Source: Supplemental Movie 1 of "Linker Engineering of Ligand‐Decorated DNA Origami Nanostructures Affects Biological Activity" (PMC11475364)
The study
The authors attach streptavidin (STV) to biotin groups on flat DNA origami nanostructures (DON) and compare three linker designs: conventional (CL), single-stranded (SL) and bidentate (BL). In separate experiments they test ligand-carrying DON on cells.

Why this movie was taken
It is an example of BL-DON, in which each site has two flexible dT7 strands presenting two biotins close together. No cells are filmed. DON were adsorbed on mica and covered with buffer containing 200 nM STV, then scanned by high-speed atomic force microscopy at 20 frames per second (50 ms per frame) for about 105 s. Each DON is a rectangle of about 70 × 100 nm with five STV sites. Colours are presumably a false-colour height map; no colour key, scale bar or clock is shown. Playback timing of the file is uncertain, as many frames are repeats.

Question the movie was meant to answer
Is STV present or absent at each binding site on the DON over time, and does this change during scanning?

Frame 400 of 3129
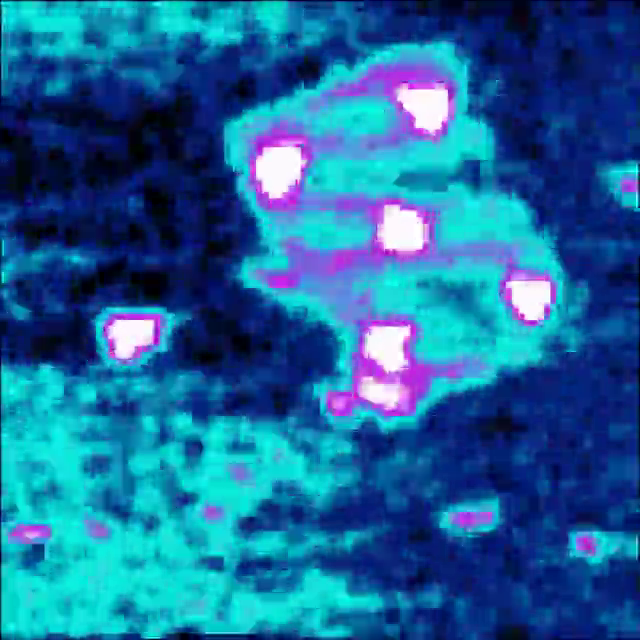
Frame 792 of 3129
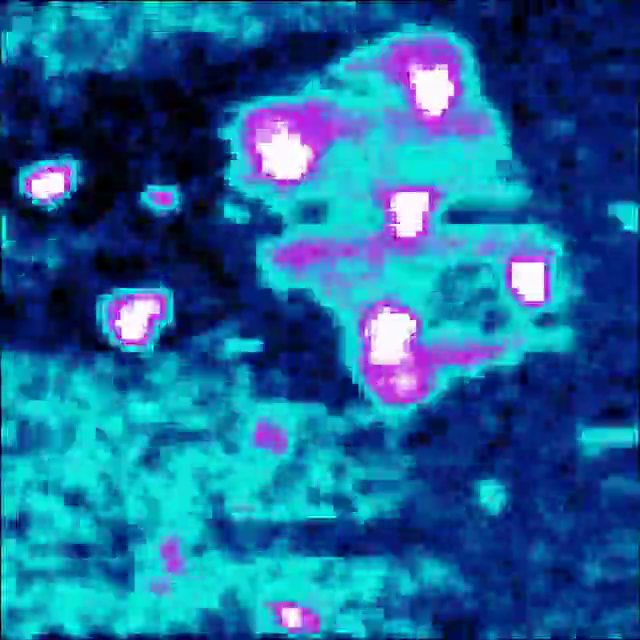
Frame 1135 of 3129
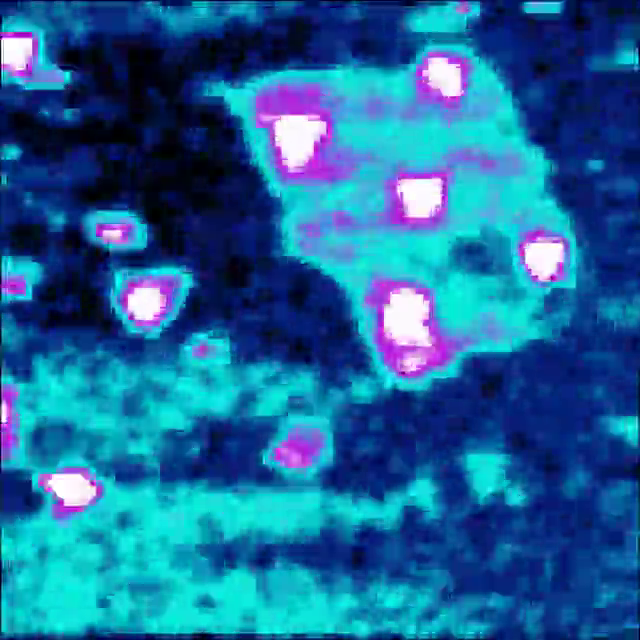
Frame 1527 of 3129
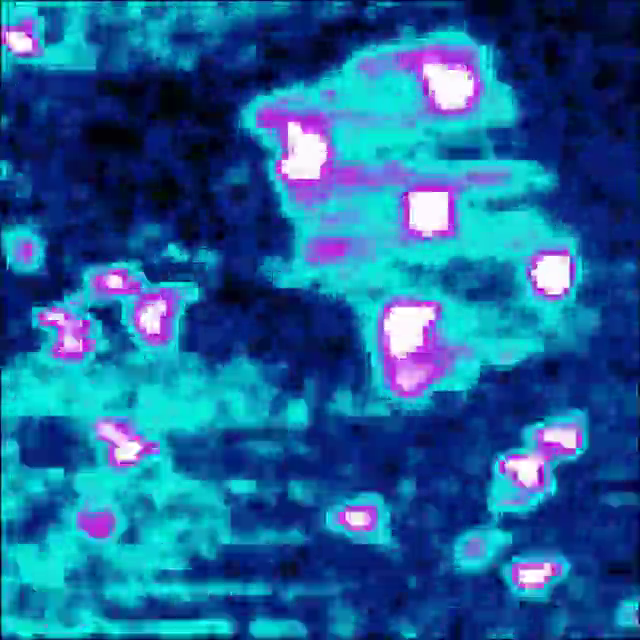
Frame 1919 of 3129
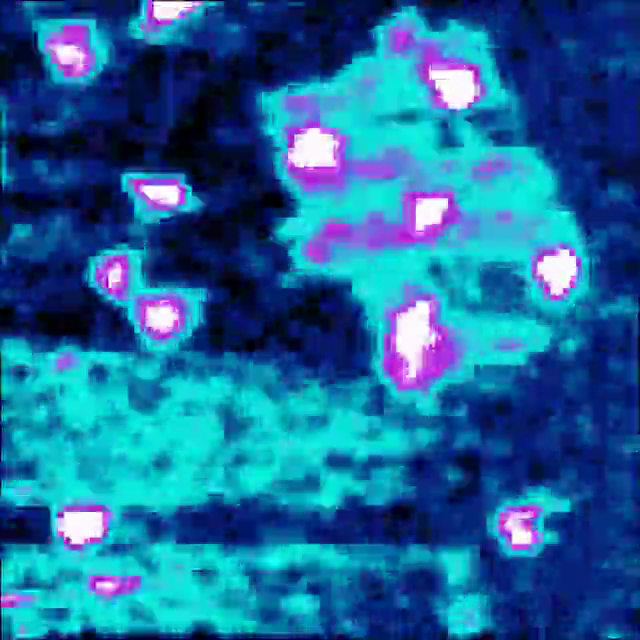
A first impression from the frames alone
The recurring neighbour returns to one fixed spot on the mica, even after the long-lived particle has moved. Seen: in frames 1521, 1788, 1877, 1919, 2055, 2144 and 2233 (hints at 275 and 453) a smaller particle sits on the same side of the long-lived one, at about the same distance and bearing. After about frame 2322 the neighbour (2411, 2678, 2945, 3034) lies at a different bearing. Judged by eye, its place relative to the central STV of the DON is nearly unchanged; the long-lived particle is what moved. Inference: the notes left weak STV-STV attraction and sticky mica open. A partner held by STV-STV contact should follow the particle, whereas this one keeps its place on the surface. This favours a mica defect or a small residue that repeatedly captures STV, close to but separate from the first particle.

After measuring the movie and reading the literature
Small particle did not follow its sliding neighbour
In one event, a small particle that had sat beside a larger one on bare mica for about 30 seconds, probably streptavidin, did not move along when the larger one slid roughly 10 nanometres, and its spot was used no more than other bare mica before or after that episode.

Loose streptavidin in this experiment also lands on bare mica. Does a small particle beside a long-lived one belong to its partner or to the surface?

What went against the finding comes first. The small particle does not return to its spot throughout the movie. It was there in one episode, about frames 1460 to 2424 or roughly 32 s; before 1400 and after 2424 the spot was used no more than arbitrary dark mica (0.10 and 0.13 against medians of 0.12 and 0.18). Only one of the four later frames offered as returns is at the spot. No raised feature marks the place, although another place near (21,71) does show one and was revisited. The test for a permanent sticky defect therefore came out against it.

What remains is one event. When the long-lived particle slid about 8 quarter-pixels (about 10 nm), the neighbour did not go with it. The two shifted apart by 7 to 10 quarter-pixels in three of three window pairs, a result independent of any reference. Their spacing was about 15-20 nm, several times a streptavidin diameter. Attachment to the partner is thus unlikely.

Whether the neighbour was truly fixed on the mica is less certain. It moved about 2 quarter-pixels in the origami frame, but two mica marks shifted by up to about 5 and disagreed with each other, so immobility is known only to within about 2-7 nm. After the slide it was detected in 9 of 14 frames, while empty control places gave 0, 0, 4 and 6. The tracker's search radius also favours a stationary answer slightly.

The best explanation is ordinary: a particle, probably streptavidin, adsorbed near the other by chance and later desorbed or was swept off. Long-lived particles occur at other mica places here and in two of two other movies, but no second slide was found to repeat the test. Returns after short gaps within the episode leave room for a temporary sticky residue. Identity, cause and the number of molecules are untested.

The paper scores only sites on the origami; none of the HS-AFM figures viewed, nor the text read, covers mica particles. The nearest paper opened, PMC7496922, treats tip effects on streptavidin bound to origami. This is a minor case of a known kind.

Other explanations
1. Permanent mica defect or residue recapturing STV (first reader). For: re-occupation after short gaps within one episode. Against: chance-level occupancy before and after; no raised feature there (0.77 against 0.85 around early; 0.84 against 1.04 late), while a spot near (21,71) did have one (1.63 against 1.11) and was revisited often, so the method can see such a spot. A temporary residue remains open. Probability about 0.18, nearly all for a temporary one.
2. N held by contact with P. For: N appeared beside P and left within about 3 s of the slide. Against: separation grew apart in 3 of 3 window pairs; 15-20 nm spacing. A weak early influence of P cannot be excluded from one event. Probability about 0.08.
3. Later detections are passing STV, N having left when P moved. For: 9 of 14 frames against up to 6 of 14 at an empty control. Against: 0 to 4 of 14 at the three other controls; run 2305-2377 spans most of the slide. Probability about 0.07.
4. Double tip, registration or palette error. Against: P and N differ within the same frames; no ghosts beside the five DON sites. Probability about 0.02.

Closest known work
Nearest opened: PMC7496922 (targeted passages), HS-AFM tip effects on STV-biotin binding on DON, stating that the tip may disrupt binding and alter motion and diffusion kinetics. Same: STV, DON, mica, scanning tip. Differs: the passages read do not follow STV adsorbed on mica.
PMC6964798 (targeted passages): non-specific protein adsorption on functionalised mica under excess streptavidin. Differs: coated mica; no dwell tracking in the passages read.
PMC12257290 (targeted passages): calls non-specific STV adsorption on mica negligible up to 413 nM in its images. Differs: here some particles stay for tens of seconds.
PMC8399889: title and opening only. Left as new: one measured example of a particle that did not follow its neighbour; no new principle.

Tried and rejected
My first draft called the DON frame a fair mica frame during the slide; tests against two mica marks showed the marks shift by up to about 5 qpx and disagree, so that was narrowed. A third mark had too few detections before the slide. C-aligned maps across the DON's 4-degree rotation near frame 2000 were split by epoch. Bearing alone misled, because P's own move swung it from about 140 to about 100 degrees. The first registration of other movies failed and was redone. The 9-22 qpx ring occupancy in Movie 2 was not read as a neighbour because raised background covers that corner.

